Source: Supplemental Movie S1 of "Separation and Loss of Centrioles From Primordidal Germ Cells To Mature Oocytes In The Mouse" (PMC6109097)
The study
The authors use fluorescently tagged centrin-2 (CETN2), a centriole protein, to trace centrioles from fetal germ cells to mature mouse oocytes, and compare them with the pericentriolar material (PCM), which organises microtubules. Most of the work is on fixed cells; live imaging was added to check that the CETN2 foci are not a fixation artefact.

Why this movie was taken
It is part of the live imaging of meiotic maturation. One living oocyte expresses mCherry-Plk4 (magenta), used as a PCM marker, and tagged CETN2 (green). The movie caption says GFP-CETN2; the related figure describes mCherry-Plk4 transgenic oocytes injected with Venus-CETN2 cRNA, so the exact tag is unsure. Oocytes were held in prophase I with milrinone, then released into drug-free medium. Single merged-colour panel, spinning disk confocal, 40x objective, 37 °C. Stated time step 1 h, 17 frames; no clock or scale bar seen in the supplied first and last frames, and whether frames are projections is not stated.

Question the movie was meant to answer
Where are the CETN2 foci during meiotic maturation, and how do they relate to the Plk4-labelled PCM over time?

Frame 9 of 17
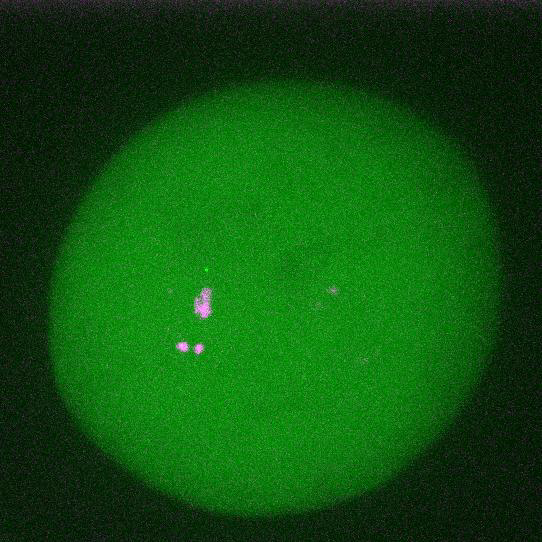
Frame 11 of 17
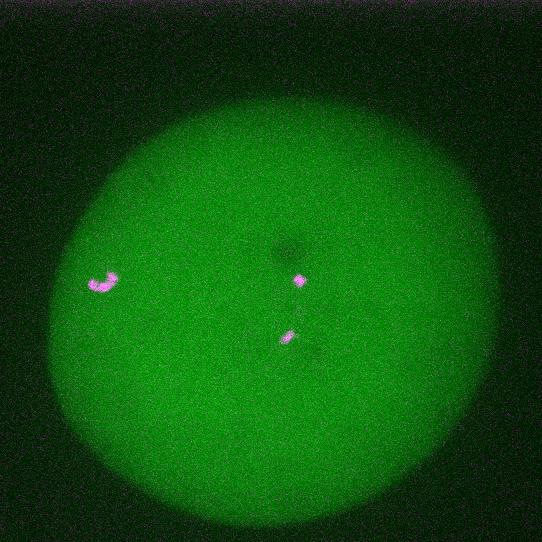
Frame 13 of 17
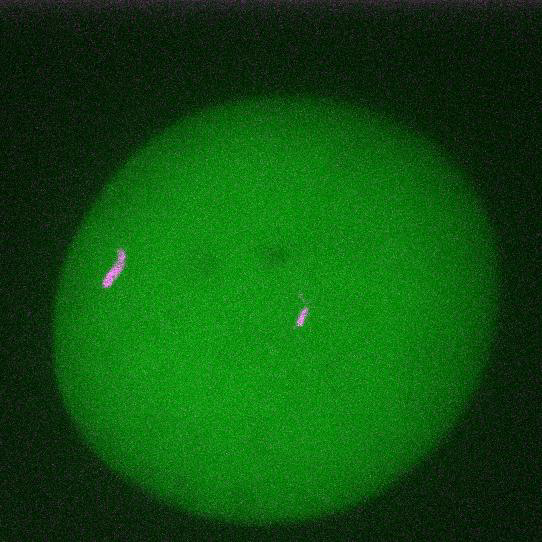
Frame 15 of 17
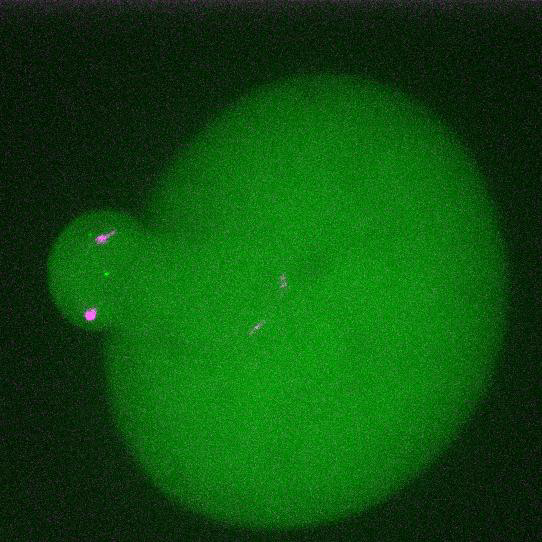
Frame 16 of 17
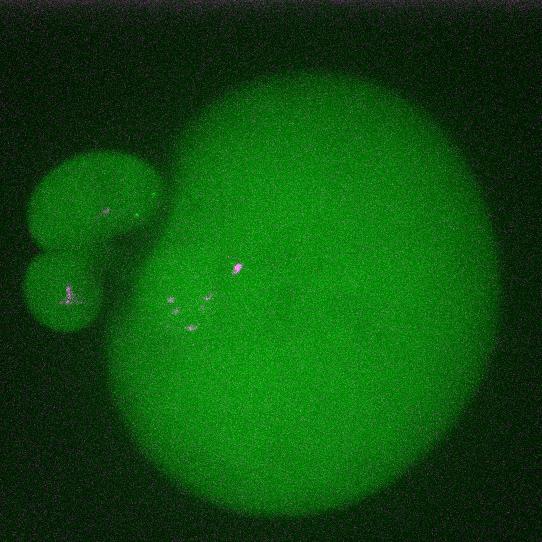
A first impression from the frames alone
CETN2 focus leaves a stationary pole and drifts along the cortex. Frames: in frame 10 a small CETN2 focus lies between the leading Plk4 body and the surface. In frames 12 and 14 a focus, barely detectable in frames 11 and 13, lies progressively farther along the same stretch of cortex, while the Plk4 body stays about 8 µm under the surface (assuming a 75 µm oocyte). Established knowledge: ARP2/3-driven flow over the cortical actin cap runs outward along the cortex in mouse oocytes. Inference: the focus may be released from the pole and carried or tethered by cortical actin, so the cortex rather than the PCM would decide where a centriole remnant goes. The drift, a few µm per hour, is much slower than free streaming should be, which would favour tethering or creeping cortex. That one particle is seen throughout is an assumption.

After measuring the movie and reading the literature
Centriole remnant shifts along egg edge before division
In one mouse egg, a presumed centriole remnant already lying outside the spindle pole appeared to shift about 10 micrometres along the cell edge over three hours and then stop, but hourly flat images cannot tell real movement from slow rolling of the egg.

First, what could not be tested. Real movement along the cortex needs depth-resolved tracking, an inert surface landmark and an actin marker. None exists here, and the one test I could run on rolling did not exclude it: if the dot sits on the surface, a roll of about 36-43 degrees about the spindle axis reproduces its path at near-constant radius.

A mouse egg is thought to discard its centrioles. In this movie a tagged CETN2 dot, a presumed centriole remnant, accompanies one pole of the first meiotic spindle. The claim was that it leaves a stationary pole and drifts along the cortex in frames 10-14.

The dot is real. Away from Plk4 it is the strongest green peak in 13 of 13 frames. It is clear in frames 10, 12 and 14; in 11 and 13 it is barely above noise but near the place its neighbours predict. It stays 9-17 pixels below the edge while the leading Plk4 body stays 50-59 deep. Its sideways distance from that body goes 11, 42, 66, 79, 71 pixels: about 10 µm, assuming a 75 µm oocyte, then a stall.

The wording is too strong. The dot had been outside the PCM since frame 2. The cell outline and texture turn 7-10 degrees of the dot's 26, and the pole swings about 10 degrees the same way. In frames 10-11, the largest step, the leading Plk4 body shifts the same way; only in frames 11-13 does the dot move without it. A swap is also possible: two dots are in the polar body at frame 15, when one was detected before.

I give passive carriage by slow flow or cap remodelling about 40%, rolling 35%, a swap 15%. The argument that slow drift implies a tether fails, because mouse streaming is about 1 nm/s, or 3.6 µm/h, in meiosis II, within the dot's own range.

This is one oocyte. S3 stops too early; S2's last frame has a dot ahead of the leading pole but deep in the cell.

The paper already reports a weak, progressively lost CETN2-PCM link. Fig 7D, apparently this oocyte, marks the dot at the edge at 9 h and two dots in the polar body at 15 h, with nothing between. Suppl Fig S2F already plots a small cortical class at metaphase I, n=37. What remains new is an apparent shift in a single cell, with no visible effect on fate: CETN2 dots are in the polar body one hour after frame 14.

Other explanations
1) Rolling of the oocyte about the spindle axis, plus small in-plane turning (~35%, raised after). FOR: a ~36-43° roll with near-constant radius (87-111 px) reproduces the path; leading Plk4 shifts the same way in frames 10-11; focus brightness alternates 61, 17, 38, 15, 35, suggesting depth change. AGAINST: needs the focus to start ~86 px off the mid-plane (inference); leading Plk4 does not shift in frames 11-13, though bodies near the axis would move little. Interior texture could not test it.
2) Different foci entering and leaving view (~15%). FOR: two foci are in the polar body in frame 15 while one was detected in frames 10-14, so one was hidden or a doublet split; in S2 the authors mark none in several frames. AGAINST: one top peak per frame on a smooth path; frame 11 within 4 px of prediction.
3) Actin or membrane tether, or creeping cortex, as first proposed (~8%). FOR: constant shallow depth. AGAINST: no actin data; the 'too slow for streaming' argument is contradicted.
4) Noise or display artefact (~2%). AGAINST: z>10 in three frames.
Separate identity question, not excluded: a PCM-free CETN2 aggregate rather than a centriole remnant; the paper shows such aggregates in GV oocytes (Fig 3E; Fig 5 legend).

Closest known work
Nearest: PMC6109097 (source, opened): same oocyte, loose PCM link, polar-body fate, and rare cortical foci at metaphase I in fixed cells (S2F). Left as new: only the apparent sideways shift in frames 11-14 of one oocyte.
PMC4966953 (opened): cortical flow away from the actin cap in mouse oocytes, ~1 nm/s; same direction and order of speed, but meiosis II and no centriole marker.
PMC5187413 (opened, passages): cortical granules move to the cortex on actin and leave a free zone near the spindle; another particle type.
PMC6168266 (opened, passages): mCherry-Plk4 overexpression fragments MTOCs and speeds spindle assembly, so this line is not neutral; no centrin tracking in the passages returned.
PMC13588283 (opened, word search only): review; only reference-list hits.
PMC3072972 (abstract only): Arp2/3 cap in mouse oocytes. PMC8792338 (MTOCs and spindle positioning) could not be opened.

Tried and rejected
Noise (rejected: peak ranking and negative-peak control). Duplicate frames (rejected: noise correlation ~0). In-plane rotation as the full explanation (rejected: 7-10° of ~26°). Roll about the spindle axis (tested; could NOT be rejected, and my earlier view that it needs an implausibly large roll was wrong). Interior texture as a roll landmark (failed: correlations 0.35-0.7, incoherent shifts; high values came from the cell edge). First S2 peak lists were contaminated by drawn arrows; a check redone with masking, still partly contaminated, so the frame-13 focus was located directly. Slow speed as evidence for tethering (rejected). Cortex deciding fate (not supported: CETN2 foci are in the polar body one frame later).

